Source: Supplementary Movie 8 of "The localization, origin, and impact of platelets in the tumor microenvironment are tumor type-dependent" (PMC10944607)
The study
The authors ask where platelets are found in two kinds of mouse tumor, AT-3 mammary tumors and B16F1 melanoma, and how platelets affect these tumors. Part of the work is live imaging of blood vessels through a dorsal skinfold chamber.

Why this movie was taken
It is the comparison without a tumor. A mouse bearing no tumor was injected intravenously with FITC-dextran (2000 kDa; green), which labels the blood plasma and so shows the vessels, and with a fluorescent antibody to GPIX (red), a platelet surface protein, which labels circulating platelets. Single panel. The printed clock runs from 00:00 to 15:49, with no unit given (probably min:s, about 10.5 s per frame over 91 frames). Scale bar 20 µm.

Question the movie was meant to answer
How do platelets behave in relation to the vessel walls in a mouse without a tumor, and for how long does any contact last?

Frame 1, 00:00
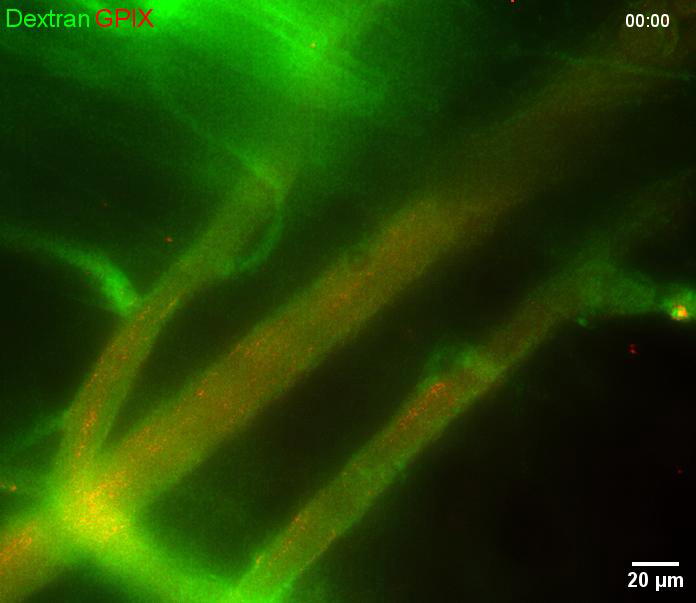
This is the microcirculation of tumor-free skin, where endothelial tubes carry plasma, red cells and platelets. The 2000 kDa dextran is too large to cross an intact wall readily, so it fills the plasma and outlines the lumens. The antibody marks GPIX, part of the GPIb-IX-V receptor with which platelets catch von Willebrand factor. In healthy vessels generally, flowing red cells push platelets toward the wall, but endothelial nitric oxide, prostacyclin and ADP-degrading CD39 keep them from activating, and subendothelial collagen stays covered. The movie tests whether platelets here simply pass by or make contacts that last.

At the start, the vessels are well filled: trunks roughly 20 to 30 µm wide, two meeting at a junction, with thinner side branches. They are probably venules, though one frame cannot show flow direction. GPIX appears as fine flecks and short streaks along the vessel axis, as expected of platelets moving during the exposure, with no thrombus blocking a trunk. Dextran dominates the margins, perhaps a plasma layer poor in cells. One compact GPIX-bright spot sits in a side branch beside the rightmost trunk; it could be an arrested platelet or small aggregate. Only later frames can separate adherent platelets from passing ones.

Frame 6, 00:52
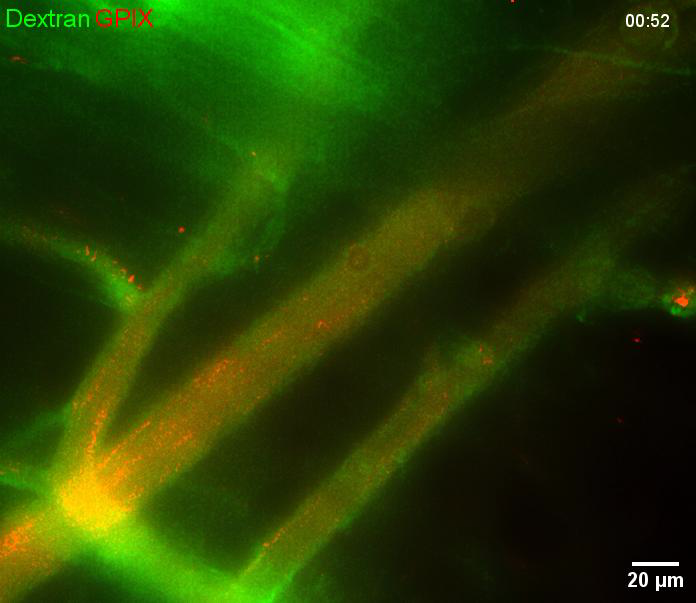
Platelets keep passing through the trunks without building a lasting deposit. The GPIX streaks lie along the vessel axis and are redistributed in every image, about 10 s apart, as expected when flow replaces the platelets faster than the sampling can follow; direction remains unreadable. Contacts with the wall appear brief: a GPIX spot at the edge of the middle trunk stays near one place from 00:31 to 00:42, then is gone from there by 00:52. Another sits on the rightmost trunk's wall beside the bulge at 00:31 and shifts about 4 µm by 00:42; by 00:52 the GPIX there lies 5 µm or more farther into the vessel. It could be a platelet sliding off the wall in slow flow, or a new arrival.

The side-branch spot noted earlier is present throughout but keeps changing shape, so platelets may be joining, leaving or rearranging there. By 00:52, separate GPIX spots line the small branch joining the left trunk, probably platelets in slower flow. The junction also brightens, but overlapping streams or a focus change could explain that as well as accumulation.

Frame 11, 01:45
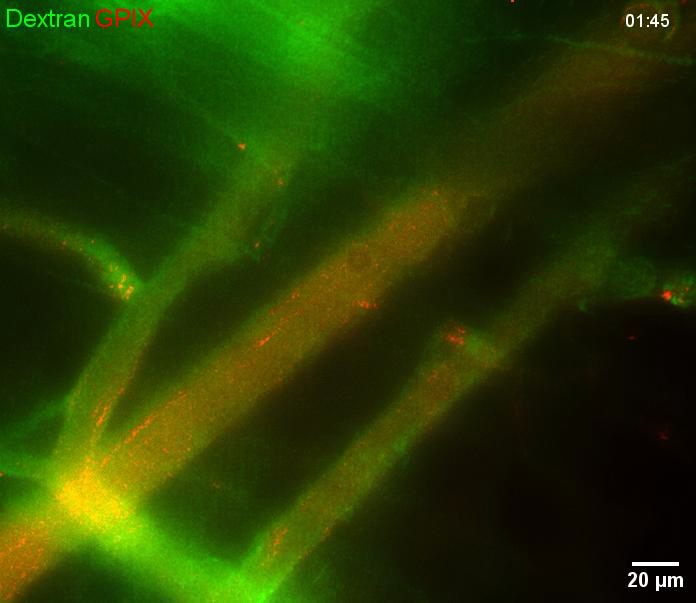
Platelets still turn over freely in the trunks, but the small branches hold more of them, in changing groups. Where a thin branch joins the left trunk, GPIX spots pack together at 01:13 and loosen by 01:24. At 01:34 they cluster at the mouth, with a few in the trunk just past it, and by 01:45 they are scattered again. A growing thrombus should keep its core, so slow or intermittent flow delivering platelets in batches is more likely, though loose, reversible clumping is possible. Another thin branch near the junction carries a GPIX streak from 01:03 to 01:34 that is almost gone at 01:45.

At the bulge on the rightmost trunk, GPIX shifts position between images, which favours slow or eddying flow over firm adhesion. The rightmost side branch is not a stable deposit either: its GPIX is strong at 01:24, absent at 01:34 and back in a new arrangement at 01:45, so platelets there clear and are replaced. The junction has not built up further, weakening accumulation there. A faint spot just outside that side branch stays nearly fixed, perhaps a platelet in a capillary that dextran does not reveal.

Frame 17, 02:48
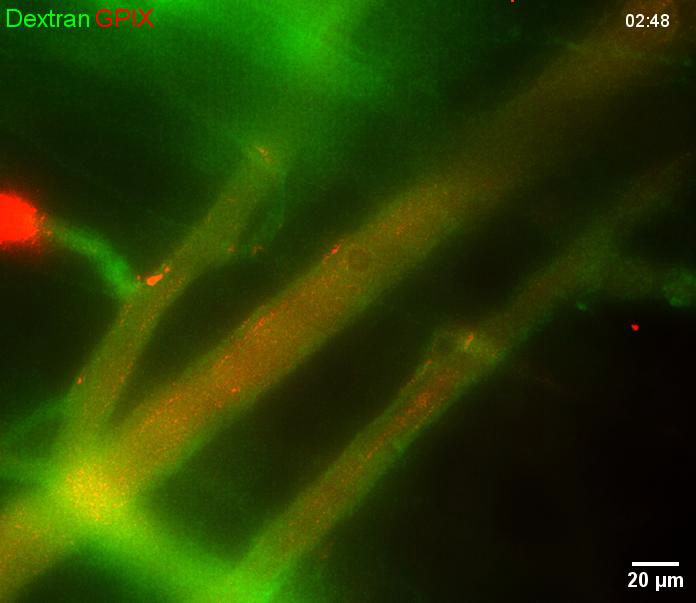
Platelet delivery from the small branches now looks batch-like, and the trunks still retain none. Platelets thin out at the mouth of the branch on the left trunk at 01:56, line the branch again at 02:17 and are nearly gone from it at 02:27, when a file of platelets fills the trunk between that mouth and the junction. The branch probably emptied into the trunk, hinting at flow toward the junction.

At 02:48 a very GPIX-bright mass at least 20 µm across, cut off by the field edge, appears at the far end of the same branch. A thrombus could hardly grow that large within one interval, so it probably drifted in, as a platelet aggregate or perhaps clumped antibody; it looks about twice as wide as the branch, so glare or defocus must exaggerate its size. A smaller clump sits at the trunk wall on the side of the mouth away from the junction. If it came out of the branch, it went the other way, so flow direction stays unsettled.

The rightmost side branch empties at 02:06, holds GPIX again at 02:38 and is empty at 02:48, so platelets visit it rather than build there. The spot outside that branch keeps its place but brightens several-fold at 02:06, so a second platelet may have joined or replaced it. This is the longest-occupied site so far, though its vessel is unseen.

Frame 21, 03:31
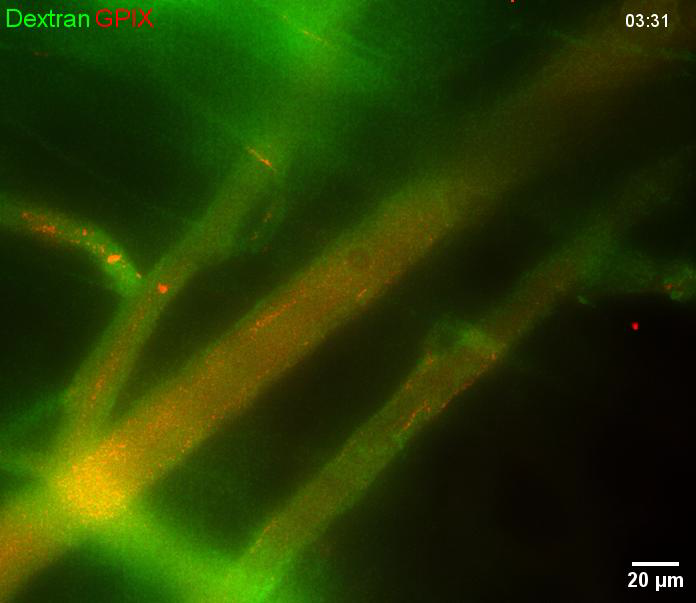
The aggregate-like material in the branch on the left trunk comes apart and clears instead of anchoring. The large GPIX mass is gone by 02:59, and ragged clumps fill the branch nearer its mouth. They loosen at 03:09, separate mostly into small spots by 03:20, and leave only a few clumps at 03:31. The mass probably moved toward the trunk and broke up, although it could have passed through with other platelets following. Either way, loose clumping in slow flow fits better than a fibrin-stabilised thrombus. The clump on the trunk wall lasted under about 20 s; the spot now near the mouth is probably a new arrival.

GPIX recurs at the far end of the left trunk in every image, alternating between spot and streak, so a small vessel probably feeds platelets in there. The rightmost side branch fills at 02:59 and is empty again at 03:09, another brief visit.

A round shadow about 10 µm wide over the middle trunk could pass for an adherent leukocyte, but it stays still while the vessels have moved about 9 µm beneath it, so it is dust and says nothing about platelet-leukocyte contact. The spot outside the rightmost branch moves with the tissue, as an attached object should.

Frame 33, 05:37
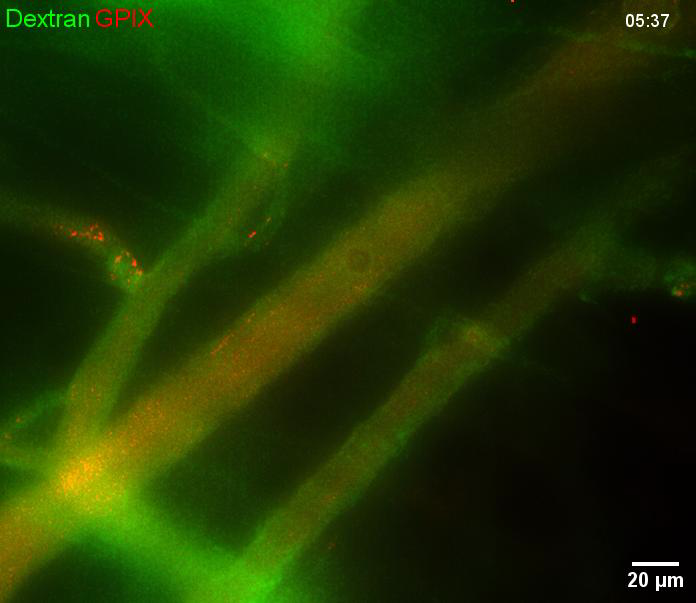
Platelet traffic now divides clearly: the trunks let platelets go, while the branch on the left trunk holds a population that keeps rearranging. GPIX stays present in that branch throughout, but clumps at 03:52 and 04:13 give way to a file along one wall at 04:34, and by 05:37 separate spots edge a dextran-filled lumen near the mouth. Slow flow with weak, reversible wall contact probably explains this better than a thrombus, though the fate of individual platelets cannot be followed.

The left trunk carries flecks at 04:13, then almost no discrete ones at 04:34, so platelet supply stays uneven. GPIX spots appear in the trunk beside the mouth at 03:52 and 04:13, but at different places and with none at 04:02, so they are separate platelets passing, not one contact. The bulge also retains nothing bright.

The rightmost side branch holds GPIX at 03:41 and again at 05:37 with empty images between, which supports repeated brief arrivals. The spot outside that branch persists and has moved only as far as the vessels around it, so it is held in place in the tissue.

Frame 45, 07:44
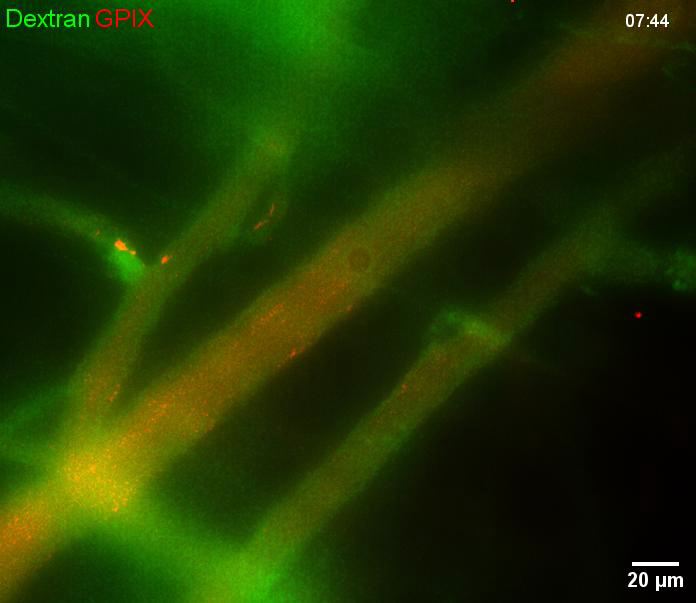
The branch on the left trunk again releases its platelets rather than building a deposit. A file of platelets lines one wall at 05:58, thins out by 06:09 and leaves chiefly one GPIX spot at the mouth by 06:19; a compact clump lies just inside at 06:40, loosens by 07:02, and another has formed by 07:44. Dextran brightens just below that last clump, perhaps a pocket of red-cell-poor plasma in stuttering flow. The mouth is occupied at 05:58 and again at 06:19 but almost clear at 06:09, so these are probably two short visits to the same corner.

At the wall of the middle trunk nearest the rightmost trunk, a small GPIX spot keeps close to one site from 07:33 to 07:44, a contact of at least 10 s. The brighter spot about 26 µm nearer the junction at 07:44 has no counterpart on the way at 07:33, so it is probably another platelet rather than one rolling along the wall.

GPIX has left the rightmost side branch again. At the left trunk's far end it comes and goes, so that feed is intermittent rather than constant. The outlying spot persists and still moves only with the tissue.

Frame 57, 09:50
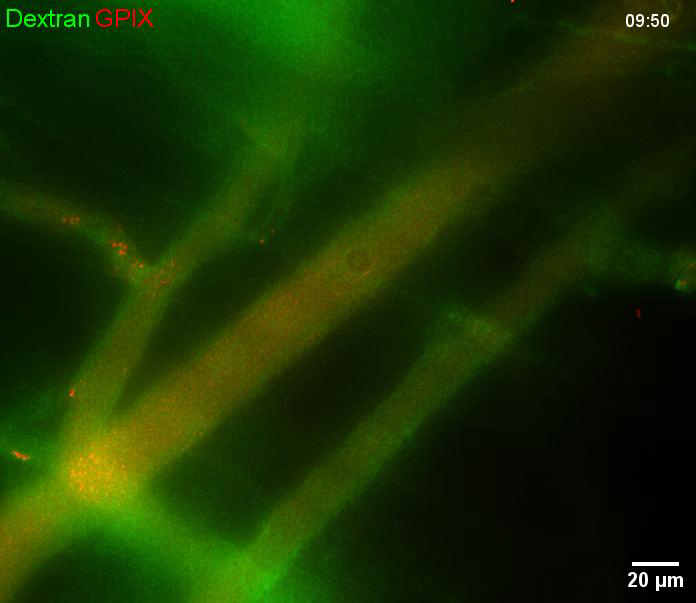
The branch on the left trunk goes through another full cycle of loading and clearing, which supports platelets being held back by slow flow and loose contact rather than building a thrombus. Scattered platelets gather through 08:26 and pack the branch up to its mouth at 08:47. Most are gone by 08:58, when a small cluster is left at the mouth, and at 09:19 the branch holds plasma with no platelets in view; by 09:50 new GPIX spots line it and reach the trunk. Complete clearance therefore takes about 30 s, most of it within one 10 s interval, and no core is left to seed growth.

The trunks still keep nothing for long. The small spot on the middle trunk's wall stays near its site until 08:05 and is gone by 08:15, a contact of about 30 s in all if it is one platelet. A clump near the junction in the left trunk at 08:05 is absent at 08:26, and a GPIX-rich patch along the middle trunk's wall at 08:47 is gone by 09:08. The junction brightens at 09:29 and fades again, so it is not accumulating platelets, though focus may contribute.

By 09:50 discrete trunk flecks are sparse, while GPIX appears in a small vessel beside the junction and faintly in the rightmost side branch. The outlying spot persists, now dimmer.

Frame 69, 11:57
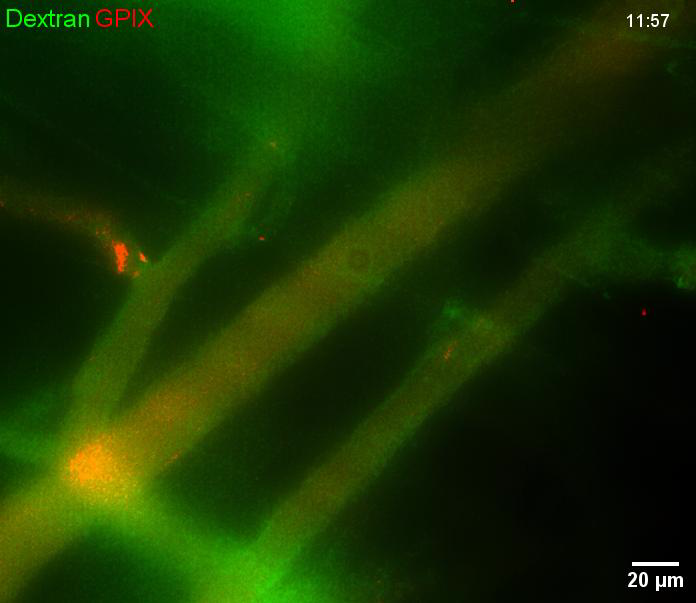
The branch on the left trunk loads, clears and reloads, so slow delivery with reversible clumping still explains it better than a growing thrombus. Its platelets clump at 10:11, are mostly gone at 10:33, pack in again along one wall at 10:43 and are reduced to a thin file at 10:54; a compact clump sits at the mouth at 11:15. By 11:57 a dense, GPIX-bright clump about 14 µm long lies just inside, with more platelets behind it; whether it holds is not yet known.

The trunks receive uneven waves of platelets but keep none. A cluster at the middle trunk's wall at 10:33 is gone by 10:54, when flecks fill the middle and rightmost trunks. Single wall spots in the rightmost trunk at 11:36 and 11:57 occupy different sites, so each contact is probably brief.

A thin capillary loop beside the upper left trunk shows a longer pause: one GPIX spot sits at its end in every image from 11:25 to 11:57, about 30 s, perhaps a platelet slowed where the channel narrows or turns.

The junction brightens at 11:57, perhaps from merging streams or a vessel turning in depth; one image cannot establish accumulation. The outlying spot persists and moves only with the tissue.

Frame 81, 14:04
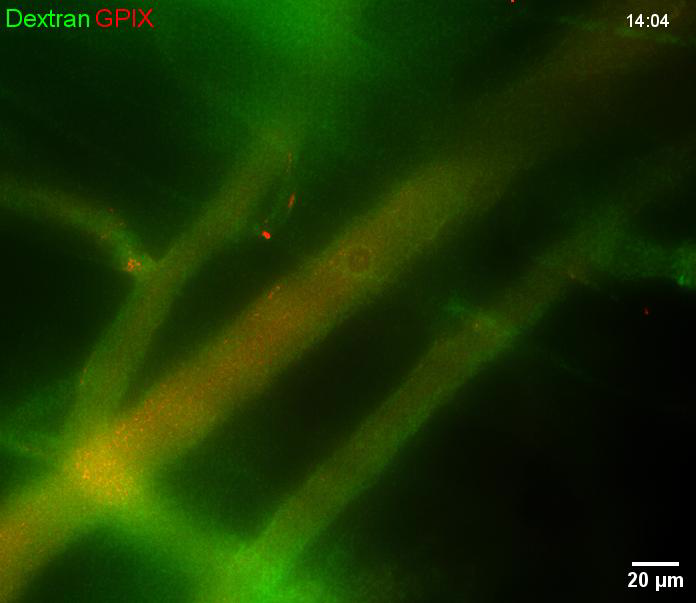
The branch on the left trunk also clears the dense clump seen at 11:57, so that was not an anchored thrombus. A remnant sits at the mouth at 12:07, one spot remains there by 12:18, platelets repack near the mouth by 13:21, and at 13:32 the branch is empty. By 14:04 a small cluster remains beside dextran-filled plasma. It lies near a stretch of wall just inside the mouth that also held GPIX at 12:49, 13:21 and 13:42, with gaps between, so platelets may be caught repeatedly in that corner. The junction's intense GPIX signal falls within about 10 s, which fits a passing wave.

The capillary loop beside the upper left trunk continues to carry platelets intermittently. Its end is occupied from 12:39 to 13:00 and again at 13:42 and 14:04, with the spot dim and displaced at 13:53, perhaps one slowed platelet or successive ones.

In the rightmost trunk, a streak at 13:00 is gone by 13:21, but a spot where a thin capillary meets the upper part of that trunk stays within about 2 µm of one site in all seven images from 12:18 to 13:21, then fades. If it is one platelet, that contact lasted about a minute without growing.

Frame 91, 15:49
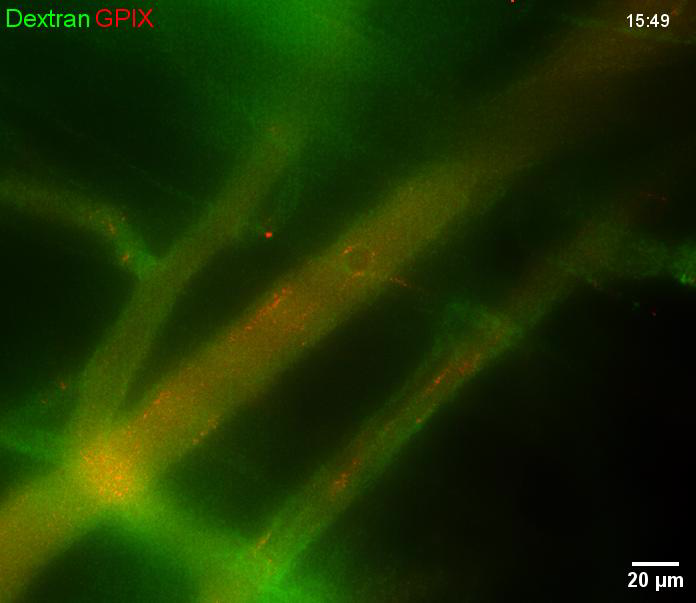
The tumor-free circulation ends much as it began, with platelets passing through the trunks in waves and no thrombus blocking a vessel. The branch on the left trunk reloads with GPIX-bright clumps by 14:56, spreads them into a file at 15:17 and holds only scattered platelets at 15:49. One stretch of its wall just inside the mouth keeps GPIX in all eight images from 14:35 to 15:49, about 75 s, while the lumen around it fills and clears. That suggests a weakly adherent platelet with others joining and leaving, or quick recapture in a sheltered corner; the signal changes shape and is small again at the end, so it does not grow.

A bright spot at the rightmost trunk's wall at 15:28 is gone by 15:38, and at 15:49 axial streaks run along that trunk. The junction stays GPIX-rich, but its speckle keeps changing, consistent with replacement rather than build-up.

The spot at the end of the upper capillary loop is absent at 14:46, then sits at the same site from 14:56 to 15:49, so it has paused at least 50 s and is still there at the end.

At 15:49 a thin GPIX file runs over the middle trunk and out past its wall. It follows a faint dextran-filled line that stays with the tissue, so platelets are probably travelling in a capillary crossing the trunk.

Apart from the outlying spot, the contacts seen last tens of seconds to a little over a minute, and the last two are cut off by the end; sampling every 10 s misses shorter ones.

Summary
In tumor-free skin, an intact endothelium normally keeps platelets inactive and collagen covered, so they circulate with the plasma. That fits the trunks here: dextran fills the lumens, while GPIX flecks and streaks change in nearly every image from 00:00 to 15:49 and leave no growing deposit. Platelet supply is uneven, with rich waves (00:52 at the junction, 15:49 in the middle and rightmost trunks) and sparse periods (04:34 in the left trunk).

The thin branch on the left trunk behaves differently. It repeatedly gathers platelets and clears: a very bright GPIX mass at 02:48 breaks up or passes by 03:31, the branch packs at 08:47 and is empty at 09:19, and a dense clump at 11:57 is reduced to one spot near the mouth by 12:18. The branch is empty again at 13:32. Slow or intermittent flow with loose, reversible clumping probably explains this better than stable thrombosis. In the last 75 s one stretch of its wall stays occupied while the rest turns over, and at 15:49 only scattered platelets remain.

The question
The movie answers partly. Most platelets pass along the vessels, and visible wall contacts in the trunks are brief, without growth. A trunk-wall clump at 02:48 lasted under about 20 s, and a spot on the middle trunk's wall stayed about 30 s (07:33 to 08:05). The longest possible contacts last about a minute if each is one platelet: in the rightmost trunk (12:18 to 13:21), on the wall of the left branch (14:35 to 15:49) and at a capillary end (14:56 to 15:49). The last two were still occupied at the end, so their true duration is unknown. The outlying GPIX spot lasts far longer, but no wall is visible beside it. By comparison, in the paper's AT-3 tumor movie with fibrin labelling, GPIX lines the walls of a branch in every image sampled over 14 min. Sampling about every 10 s cannot follow individual platelets or catch shorter contacts, the clock unit is inferred, and this is one field.

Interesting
First, the left branch may receive platelets in batches, including the mass at 02:48, because of fluctuating flow or reversible aggregation; clumped antibody is an alternative for that mass. The cycling is clear, its cause and the flow direction uncertain. Infused 500 kDa dextran reduces venular flow in rats (PMC4605724); whether the 2000 kDa tracer does so here is unknown. Fast imaging with labelled red cells, a second platelet marker, a control antibody and P2Y12 blockade could separate these.

Second, the outlying GPIX spot stays within about 3 µm of one place in the tissue for the whole movie, while the tissue itself drifts about 17 µm. It brightens abruptly at 02:06 and later fades, so more than one platelet may have been involved. It could be platelets arrested in an unseen capillary, or label held by a tissue cell. Persistence is fairly certain, identity is not. Endothelial and macrophage labelling in a z-stack would help.

Third, the wall site in the left branch is occupied only now and then until about 14:30 and continuously afterwards. This could be a sheltered corner that recaptures platelets or the start of weak adhesion. Imaging itself is a possible cause, since FITC-dextran under strong, continuous light is used to provoke platelet thrombi in mouse venules (PMC3401143). Confidence is low. Lower light, faster sampling and labels for von Willebrand factor and fibrin would test it.

